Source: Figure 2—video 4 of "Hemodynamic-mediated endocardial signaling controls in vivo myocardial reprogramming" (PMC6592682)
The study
The authors kill ventricular heart muscle cells in larval zebrafish with a drug-activated enzyme, and test whether blood flow and signalling in the heart lining and muscle influence the response to injury.

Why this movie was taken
It is part of the measurement of blood flow inside injured hearts, for comparison with uninjured controls. The live fish is vmhc:mCherry-NTR; gata1:DsRed, 6 days old, 24 h after metronidazole treatment to ablate the ventricle. Red is DsRed in red blood cells; the ventricular muscle transgene is also red, so some red could come from it. Arrows are local flow velocity estimates (direction and speed) from particle image velocimetry, averaged over matching phases of many heartbeats; their colour scale is not explained. Single-plane, high-speed confocal images, acquired at 50-100 frames per second and shown at 24. One panel; the chambers are not labelled, and there is no clock or scale bar.

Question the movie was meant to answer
In which direction, and how fast, does blood move in different parts of the injured heart during the heartbeat?

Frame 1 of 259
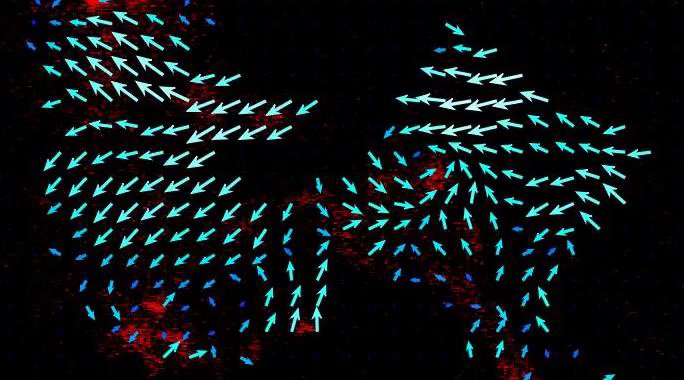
The larval zebrafish heart is a two-chambered pump. The atrium fills from the veins and contracts, sending blood through the atrioventricular canal into the ventricle, which ejects it into the outflow tract, while valves limit backflow. Endocardial cells line this path and, in other zebrafish work, sense the shear and its reversals and signal to the muscle. Here nitroreductase in ventricular muscle cells has turned metronidazole into a toxin, killing many of them a day earlier. The movie tests how blood moves when the ventricle is damaged but the atrium was not targeted.

At this phase of the beat, blood is moving through two broad compartments joined by a narrow waist, probably the two chambers and the canal, though which is which cannot yet be assigned. Flow is not one uniform stream: in one compartment it fans toward the far wall, while in the other, blood entering from the waist meets streams from the opposite side and turns along one wall. Short, disordered arrows near some margins suggest slow or recirculating blood. The sparse DsRed signal is mostly blurred red cells, perhaps with some surviving muscle; because the arrows average many beats, they extend beyond the cells seen here. One phase cannot separate filling from ejection or show impaired pumping.

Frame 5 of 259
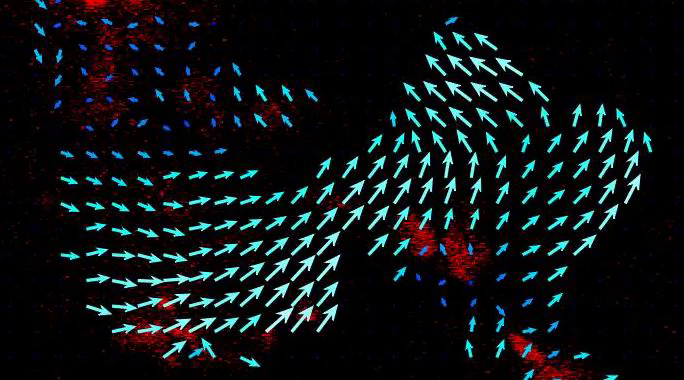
The ventricle has probably begun to contract and is pushing blood backward into the atrium. Blood in the chamber that was fanning toward its far wall has reversed: it now converges on the waist, speeds up and crosses into the other chamber. In an uninjured larva of this study filmed the same way, blood enters the chamber with the tapering lower end and crosses the canal into the other one. The donor here is therefore probably the ablated ventricle, the waist the atrioventricular canal and the receiver the atrium. The control canal shows no comparable stream back into the atrium, so incomplete valve closure is a reasonable reading, although out-of-plane flow or wall motion could mimic the crossing.

Only the lower ventricle drives this stream. The fast flow in its upper part has become slow and disordered, so contraction starts low or is uneven. In the atrium, opposing streams have given way to a largely shared upward flow that splits, one branch toward the roof and the other along the outer wall, as expected of a chamber being filled through the canal. Blood near the atrium's tapering lower end stays slow, so venous return adds little in this plane yet.

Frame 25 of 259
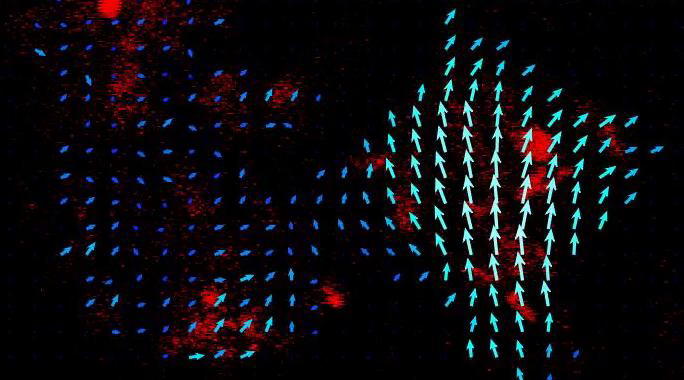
The ventricle has probably completed a contraction and paused, while the atrium changes from filling through the canal to filling from the veins. Ventricular flow toward the canal first spread from the lower chamber to the whole of it and sped up, and the stream through the waist into the atrium strengthened with it. Both then faded almost to rest, as expected if ventricular contraction drove the backward stream. No in-plane stream climbs out of the upper ventricle, where blood leaves in the control heart, although the outlet may lie outside this plane.

The labelled patch on the lower ventricular wall moved toward the canal by about a sixth of the chamber's width and then stopped. It is probably surviving muscle drawn in by contraction, although whole-heart motion could contribute. Arrows near that wall may therefore partly record moving muscle rather than blood.

Atrial blood did not stop with the ventricle. Labelled cells came in from the tapering lower end, and flow there swung into a column running up the chamber, fastest in the middle. This column sweeps the lower atrium, so its earlier slow flow was a phase of the beat rather than permanent stasis. Pumping strength cannot be judged without a velocity scale.

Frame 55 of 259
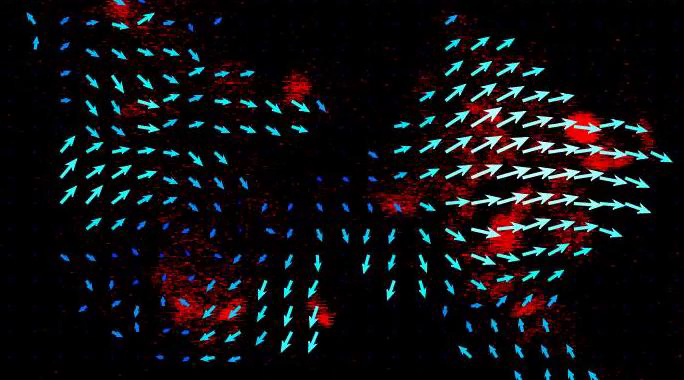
The atrium is probably still expanding after the main venous stream has eased, while the ventricle leaves its pause. The rising atrial column weakened first; flow then swung round and strengthened toward the outer wall, fanning out from the canal side, as inflow at the tapering end fell almost to rest. Labelled cells appeared at the canal and moved into the atrium, so a little blood may still enter from that side. Canal arrows stay weak and briefly lean toward the ventricle, however, so wall expansion drawing blood from outside this plane fits better than ventricular backflow.

A bright body that came in with the column slowed beside the outer wall, then shifted outward with the new flow. It is probably one or more red cells in the slower blood near the wall, since the muscle transgene should not label atrial muscle.

Ventricular blood, nearly still before, first moved along the far wall, then turned toward the canal above, while blood beside the canal below moved downward. The labelled patches on the ventricular margin shift in a similar loop, so the wall may be twisting or recoiling as it relaxes. Filling is not yet coordinated in this plane.

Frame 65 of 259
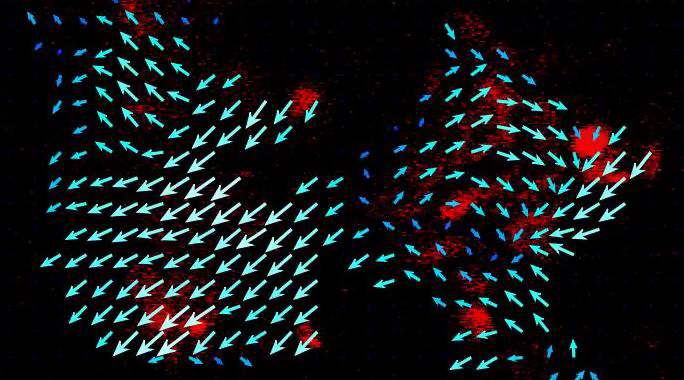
The heart has probably entered atrial contraction, which adds its push to a ventricle that had already begun to fill. The atrium first kept filling toward its outer wall while red cells streamed in from its tapering lower end, as expected of venous return. Blood beside that wall then reversed sharply inward, while upper blood still moved outward, so contraction probably begins near the wall and has not yet emptied the whole chamber. Near the canal, lower streams now lean into the ventricle.

Ventricular blood began moving away from the canal before this reversal, in the lower chamber first while upper blood still leaned toward the canal, perhaps through passive relaxation. It then accelerated broadly toward the far wall, consistent with an added atrial push. The labelled patch on the lower ventricular wall hardly moved at first, then shifted away from the canal, as surviving muscle on an expanding wall would.

Labelled cells reach the canal mouth but are not seen to cross it, and canal arrows remain short, so much of the ventricle's inflow may pass outside this plane.

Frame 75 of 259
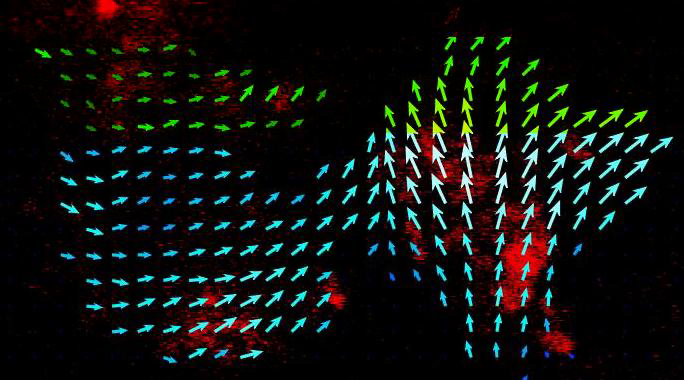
The atrium has probably contracted through most of its extent, pushing the ventricle into its fastest filling. Blood from the atrium's outer wall and roof converged on the lower mid-chamber, while ventricular blood sped toward its far wall in both upper and lower parts. The labelled patch on the lower ventricular wall moved farther from the canal, as expected if it is surviving muscle carried outward by the filling chamber.

The bright body that had stayed beside the atrium's outer wall left it, and bright cells lay in the lower mid-atrium and at the canal mouth. Free red cells swept inward by atrial emptying would do this, although no single cell can be followed through the jump. Arrows inside the canal stay short, so much of the crossing may lie outside this plane.

A decoding fault spoils the last image. Part of its arrow field is miscoloured, and its arrows and cells both jump to a pattern from another phase of the beat. The reversal it seems to show, with ventricular blood moving toward the canal and a column rising in the atrium, cannot be read as an event here.

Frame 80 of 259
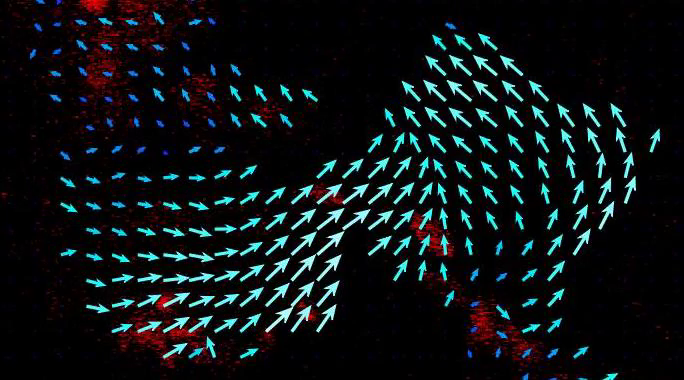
The ventricle has probably begun contracting again, and the case for regurgitation is stronger. When last clearly imaged, about two images earlier, its blood was rushing toward the far wall; lower ventricular blood now runs toward the canal, fastest at the canal approach. Arrows run unbroken through the waist into the atrium, much as at frame 5. A blurred labelled patch, probably red cells, lies in that stream, and such a stream is absent from the uninjured control's canal. Upper ventricular flow has nearly stopped, so contraction again appears to start low. The labelled patch on the lower wall has begun to move toward the canal, which suggests that surviving muscle is shortening there.

The atrium has changed from emptying to filling. Blood that was converging on its lower middle now moves up the chamber, along the outer wall and from the canal side toward the roof. The tapering lower end shows slow flow with a few labelled cells, so venous return is still weak in this plane while the canal stream is strong. Out-of-plane flow or wall motion could contribute to the crossing, and one control heart cannot show that injury caused it.

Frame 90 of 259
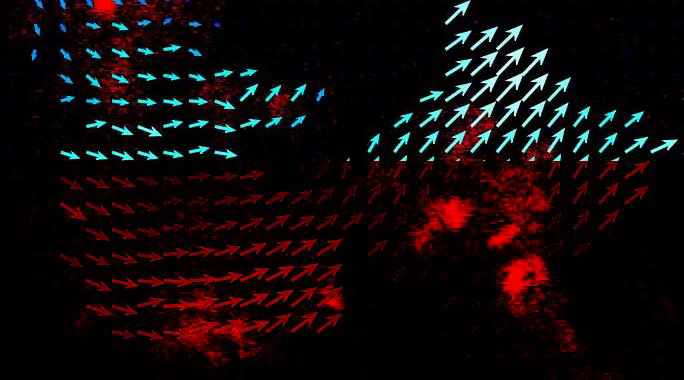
The ventricle now appears to be contracting across its whole extent while the atrium fills. Upper ventricular blood, nearly still at frame 80, has joined the lower stream toward the canal side. The labelled patch on the lower ventricular wall moved canal-ward by about a sixth of the chamber's width, so much of the flow beside it may be muscle and blood moving together. In zebrafish the outflow tract also lies near the canal, at the ventricular base, so part of this convergence could be normal ejection leaving the plane. In the uninjured control, however, contracting ventricular blood climbs steeply toward the top of the chamber, which it does not do here.

In the atrium, bright labelled cells advance from the tapering lower end into mid-chamber. Venous return has therefore picked up, which further supports the chamber labels. Upper atrial flow has swung toward the outer wall, as expected of a filling, expanding chamber.

Arrows ran through the waist at first, but these brightest cells came from the venous end, so they add no evidence for regurgitation. A decoding fault leaves the final lower-half arrows unreliable, including those at the canal.

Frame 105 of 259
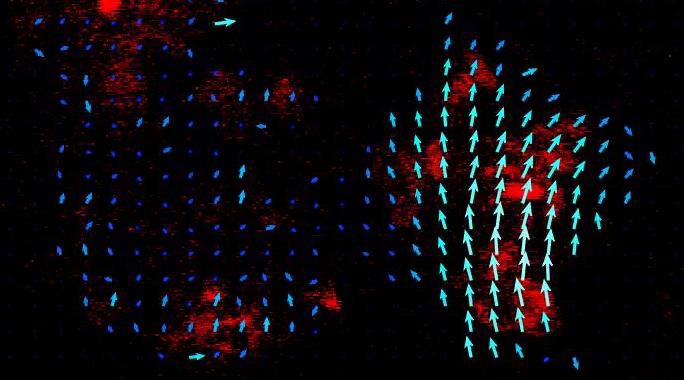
The ventricle has probably finished contracting and is pausing before it refills, while the atrium continues to fill from the veins. Ventricular flow toward the canal weakened and then nearly vanished, leaving short, disordered arrows, and the stream through the waist faded with it. Labelled cells kept entering the atrium's tapering lower end in a fast column, so venous return does not depend on blood crossing from the ventricle.

Atrial flow also swung from a slant toward the outer wall to nearly straight up the chamber. Loss of a sideways push from the canal would explain this and fits brief regurgitation, but slowing wall expansion could do the same. The pattern resembles frame 25, as expected of a repeating beat.

Labelled patches along the ventricular margins are now almost at rest, after the lower one drew toward the canal during the contraction just ended. They have returned to nearly the same places as at this phase of the previous beat, which free cells would not do. They are therefore attached, most likely surviving vmhc-labelled muscle that still shortens, and this supports the chamber labels.

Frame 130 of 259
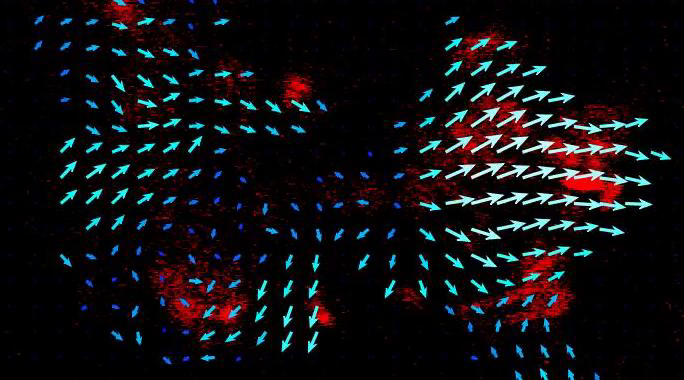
The atrium is probably making a late expansion while the ventricle leaves its pause. Atrial blood swung from the rising column to a fast fan toward the outer wall, as the lower-end inflow dropped nearly to rest and then weakly resumed. Labelled cells appeared near the canal, but canal arrows stayed weak and the ventricle was almost still when the swing began, so ventricular backflow is unlikely to drive it. Wall expansion drawing blood from outside this plane fits better. This weakens frame 105's argument that an outward slant favours regurgitation.

A bright body that had risen with the venous column stopped climbing, then shifted outward with the fan, as at frame 55. Its path follows the change in flow direction, so it is probably one or more red cells, slowed in blood near the outer wall.

Ventricular blood first rose along the far wall, then turned inward above while lower blood beside the canal moved downward. The margin patches that are probably surviving muscle shifted in the same loop, so wall twisting or recoil during relaxation may contribute; it is not coordinated ejection.

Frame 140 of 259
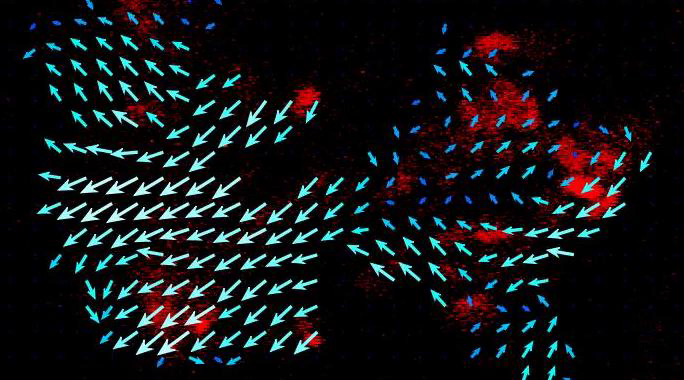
The atrium has probably begun contracting, driving blood forward through the canal into an already filling ventricle. Lower ventricular blood strengthened toward the far wall first, while atrial blood still fanned outward and venous inflow picked up. Ventricular relaxation probably started this filling. The order repeats that of frames 55 to 65, so the loop at frame 130 may be the start of filling in the lower ventricle, with wall twisting still possible.

Blood beside the atrium's outer wall then reversed inward, and the whole ventricle surged, with arrows running continuously from lower atrium through the canal. The labelled patch on the lower ventricular wall moved away from the canal with this surge, as surviving muscle on an expanding wall would. Upper atrial blood still drifts weakly upward, so emptying is uneven in this plane. The venous end shows no clear backflow.

The bright body moved slightly farther outward, then back inward with this reversal, staying beside the wall. That fits red cells in slow near-wall blood that follow the local flow. The sequence favours the current chamber labels, but cannot show whether the amount of filling is normal.

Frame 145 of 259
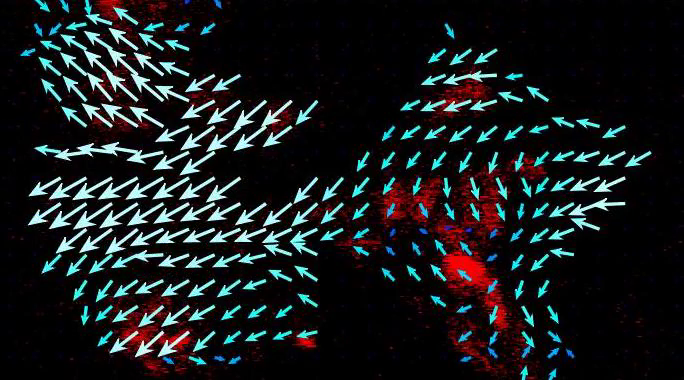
The atrium's contraction has probably spread from its outer wall through the chamber, while the ventricle is still filling. Upper atrial blood, which lagged at frame 140, has reversed from drifting outward to moving inward, then turns down toward the level of the canal. There it meets weaker streams rising from the lower chamber, leaving a slow zone where some blood probably leaves this plane. Arrows cross the waist forward, and flow has strengthened in the upper ventricle, as expected of an added atrial push. The labelled patch on the lower ventricular wall moved still farther from the canal.

At the venous end, some arrows now point down out of the atrium, where they pointed up before. This suggests brief backflow toward the veins, though neighbouring arrows disagree and labelled cells still lie there.

The bright body is gone from the outer wall, and another bright patch now lies in the lower mid-atrium. It could be the same red cells swept inward, or others from the venous end, because the jump between images is too large to follow.

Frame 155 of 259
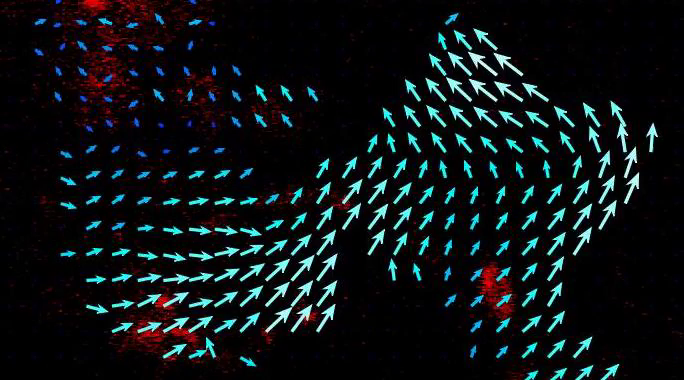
The ventricle has probably begun contracting again, starting low on its canal side. Blood there slowed and turned up toward the canal while the rest of the chamber was still filling; then the whole lower ventricle reversed, fastest at the canal approach, and upper flow nearly stopped. Contraction may therefore spread unevenly, although wall twisting or out-of-plane flow could produce the same stagger.

Atrial emptying faded in the lower chamber first while inflow from the outer wall and roof persisted. Atrial blood then swung upward, joined by renewed inflow from the venous end, so frame 145's possible venous backflow was brief at most.

Arrows again run from ventricle through waist into atrium, as at frames 5 and 80. Because they are phase-averaged, this recurrence is not independent proof of regurgitation, and no labelled cell is clearly followed across.

The bright patch moved from the lower mid-atrium toward the canal, then disappeared, which favours free blood cells over attached tissue for that patch.

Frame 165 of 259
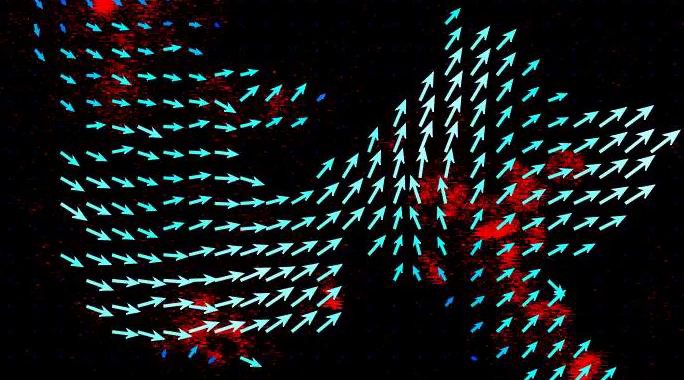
The ventricle's contraction has probably spread from its lower part to its whole extent, while the atrium fills from both ends. Upper ventricular blood, nearly still at frame 155, now moves toward the canal side, repeating the lower-then-upper order of frames 80 to 90. The labelled patch on the lower ventricular wall moved toward the canal by about a seventh of the chamber's width, and the gap between it and the canal-side patch narrowed. Surviving muscle there is probably shortening; the patch on the upper margin shifted much less.

In the atrium, the last inward flow along the roof turned outward as the chamber expanded. Many labelled cells then poured in from the tapering lower end and spread through mid-chamber, as expected of venous return.

The waist stream ran fastest midway, then eased. A faint labelled patch appeared successively on the ventricular side, in the waist, then just inside the atrium. If it is one group of red cells, this is more direct support for regurgitation than the phase-averaged arrows, but its identity is uncertain, and wall motion there could contribute.

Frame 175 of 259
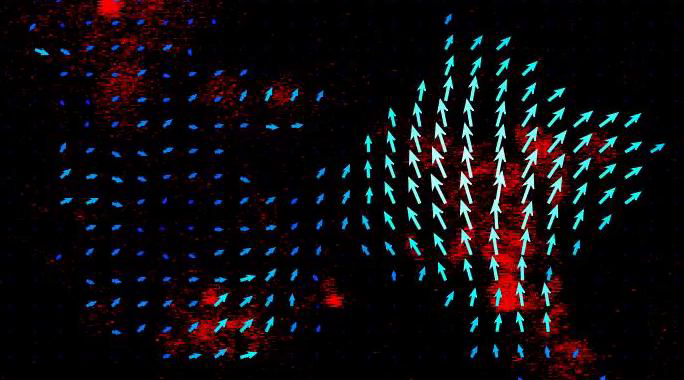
The ventricle is probably ending its contraction while the atrium keeps filling from the veins, repeating the sequence of frames 90 to 105. Ventricular blood slowed throughout the chamber and is now nearly still, except for a weak stream toward the canal in its lower canal-side part. That region also moved first at frame 155, so its muscle may shorten for longer, although out-of-plane flow could look the same.

The waist stream faded with ventricular flow, as expected if the ventricle drove it. Atrial blood did not fade: labelled cells pour in from the tapering lower end, and the fastest flow shifted to mid-chamber. There it rises and fans toward both the outer and canal-side walls, which fits venous filling of an expanding chamber.

Labelled patches along the ventricular margins have almost stopped, after the lower one drew toward the canal up to frame 165. Their stop together with the flow fits surviving muscle reaching the end of its shortening. No new labelled cells clearly cross the canal, so the evidence for regurgitation is unchanged.

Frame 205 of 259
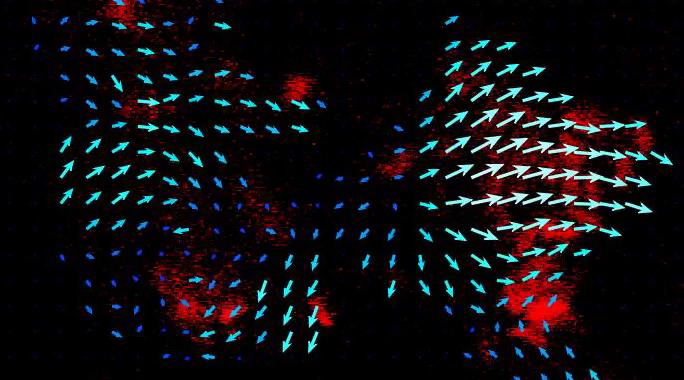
The atrium is probably making its late outward expansion again as the ventricle leaves its pause, repeating the sequence of frame 130. Atrial blood rising from the veins slowed, then swung into a fast fan toward the outer wall while lower-end inflow fell almost to rest. A cluster of labelled cells stalled at that end, and weak inflow is now resuming. Mid-atrial cells shifted outward with the fan, as expected of free cells carried by it.

Ventricular blood was nearly still, then rose along the far wall, and now turns toward the canal side and down it, while the lower centre stays slow. Labelled marginal patches shifted in the same sense, the lower-wall one upward, the upper one toward the canal side and the canal-side one downward. If they are surviving muscle, as their return to the same places each beat suggests, part of this loop may be the wall twisting as it relaxes.

Canal flow is weak, with at most a slight lean toward the ventricle, so ventricular backflow is an unlikely driver of the atrial surge.

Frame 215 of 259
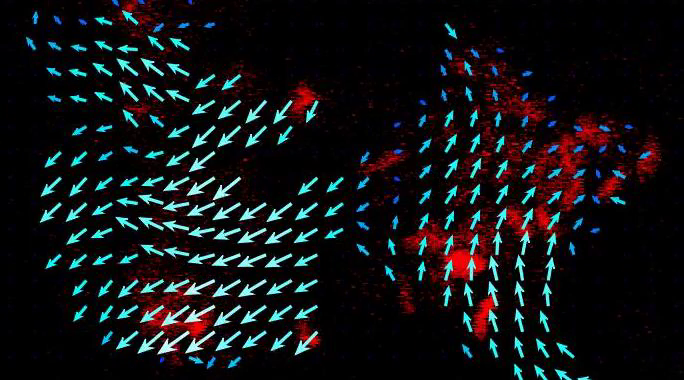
The atrium has probably begun contracting again, adding its push to a ventricle that was already filling. Lower ventricular blood turned toward the far wall first, while upper blood still leaned toward the canal and the atrium still fanned outward, so early filling probably comes from ventricular relaxation. Blood beside the atrium's outer wall then slowed and partly reversed, as flow surged throughout the ventricle and weak canal arrows leaned forward. This lower-first order repeats frame 140, so the loop at frame 205 again looks like the start of filling, though twisting could still contribute.

Atrial emptying is not yet coordinated: a broad column still rises from the veins, with no clear backflow. The stalled cluster of labelled cells moved into the lower mid-atrium and toward the canal, more sideways than the averaged arrows predict. Inward wall motion may be pushing it, or this beat may differ from the average. Frame 145's similar patch could therefore have come from the venous end rather than the outer wall.

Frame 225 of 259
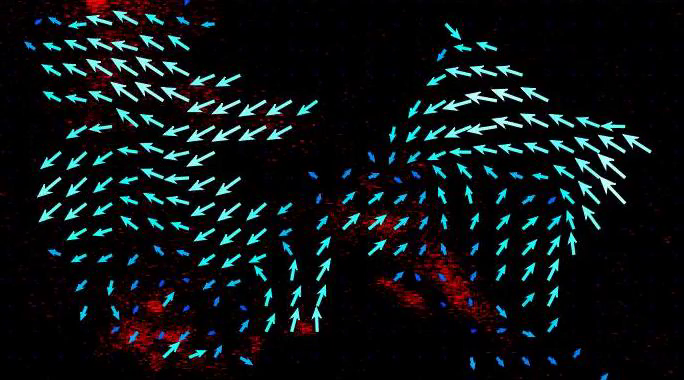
The atrium's contraction has probably spread along its roof, while the ventricle passes peak filling and begins to contract in its lower canal-side part. Atrial blood along the outer wall and roof reversed toward the canal first, as ventricular filling became fastest. Ventricular flow then eased, nearly stopping low in the chamber, and blood on the lower canal side turned upward while the upper ventricle was still filling. The two contractions therefore seem to overlap, as at frames 145 to 155, although wall twisting could mimic this.

Near the canal, descending atrial blood meets arrows rising from the ventricle, leaving a slow zone between them. Labelled cells have gone from mid-atrium, and a faint patch now lies just inside the canal. They probably moved there with atrial emptying, against the averaged arrows, so this patch does not add evidence for regurgitation.

Venous inflow persisted at first, then weakened, and a few arrows at the atrium's lower end now point outward, suggesting slight backflow as at frame 145.

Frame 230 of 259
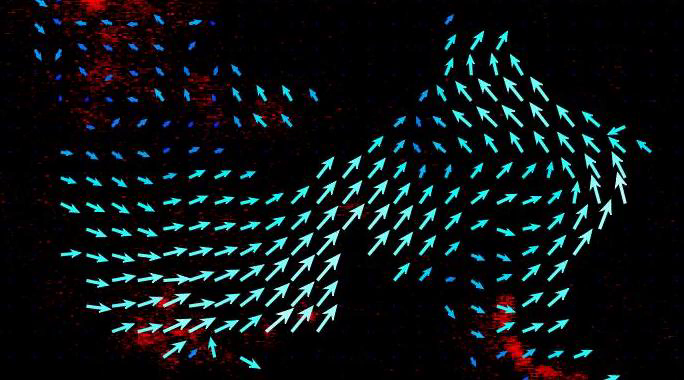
The ventricle's contraction has probably taken over its whole lower half, while the atrium switches from emptying to filling. Lower ventricular blood, slow or still filling at frame 225, now runs toward the canal, fastest at the canal approach. Upper blood has nearly stopped, so contraction again seems to start low. The labelled patch at the ventricle's lower margin shifted slightly toward the canal with the flow, so surviving muscle there is probably beginning to shorten.

Atrial roof blood turned from inward to upward, the slow zone by the canal was swept away, and arrows run unbroken from ventricle into atrium. The same stream appeared at frames 80 and 155, spaced one beat apart. The fields are alike but not identical, so this is not one image of the beat simply replayed; averaging may still link them, and the recurrence is only partly independent evidence for regurgitation. The faint patch inside the canal has mostly gone, with no cells traceable across.

Labelled cells now lie lower in the atrium's venous end, either newly arriving or pushed back by the slight backflow suspected at frame 225.

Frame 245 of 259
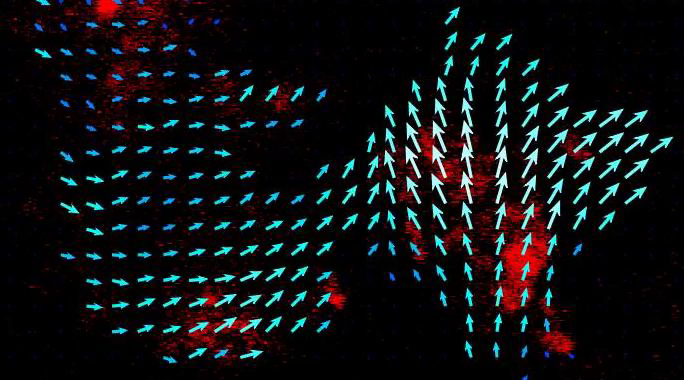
The ventricle's contraction has probably spread from its lower half to its upper part and is now easing, while the atrium's filling becomes mainly venous. Upper ventricular blood joined the flow toward the canal, repeating the lower-then-upper order of frame 165. The waist stream peaked with it, then weakened. Atrial blood first fanned toward the roof and outer wall, then swung into a column, fastest in mid-chamber, as labelled cells poured in from the lower end.

The labelled patches on the ventricle's margins shifted with the contraction: the lower-wall one moved toward the canal by about a sixth of the chamber's width, the upper one much less, and the lower canal-side one nearly stopped as flow eased. The lower-wall and canal-side patches drew closer together, so they are probably surviving muscle in a shortening wall, though whole-heart motion could contribute.

A faint patch in the waist edged toward the atrium before incoming cells obscured it. Like frame 165, this gives weak support for regurgitation; a full crossing is not visible.

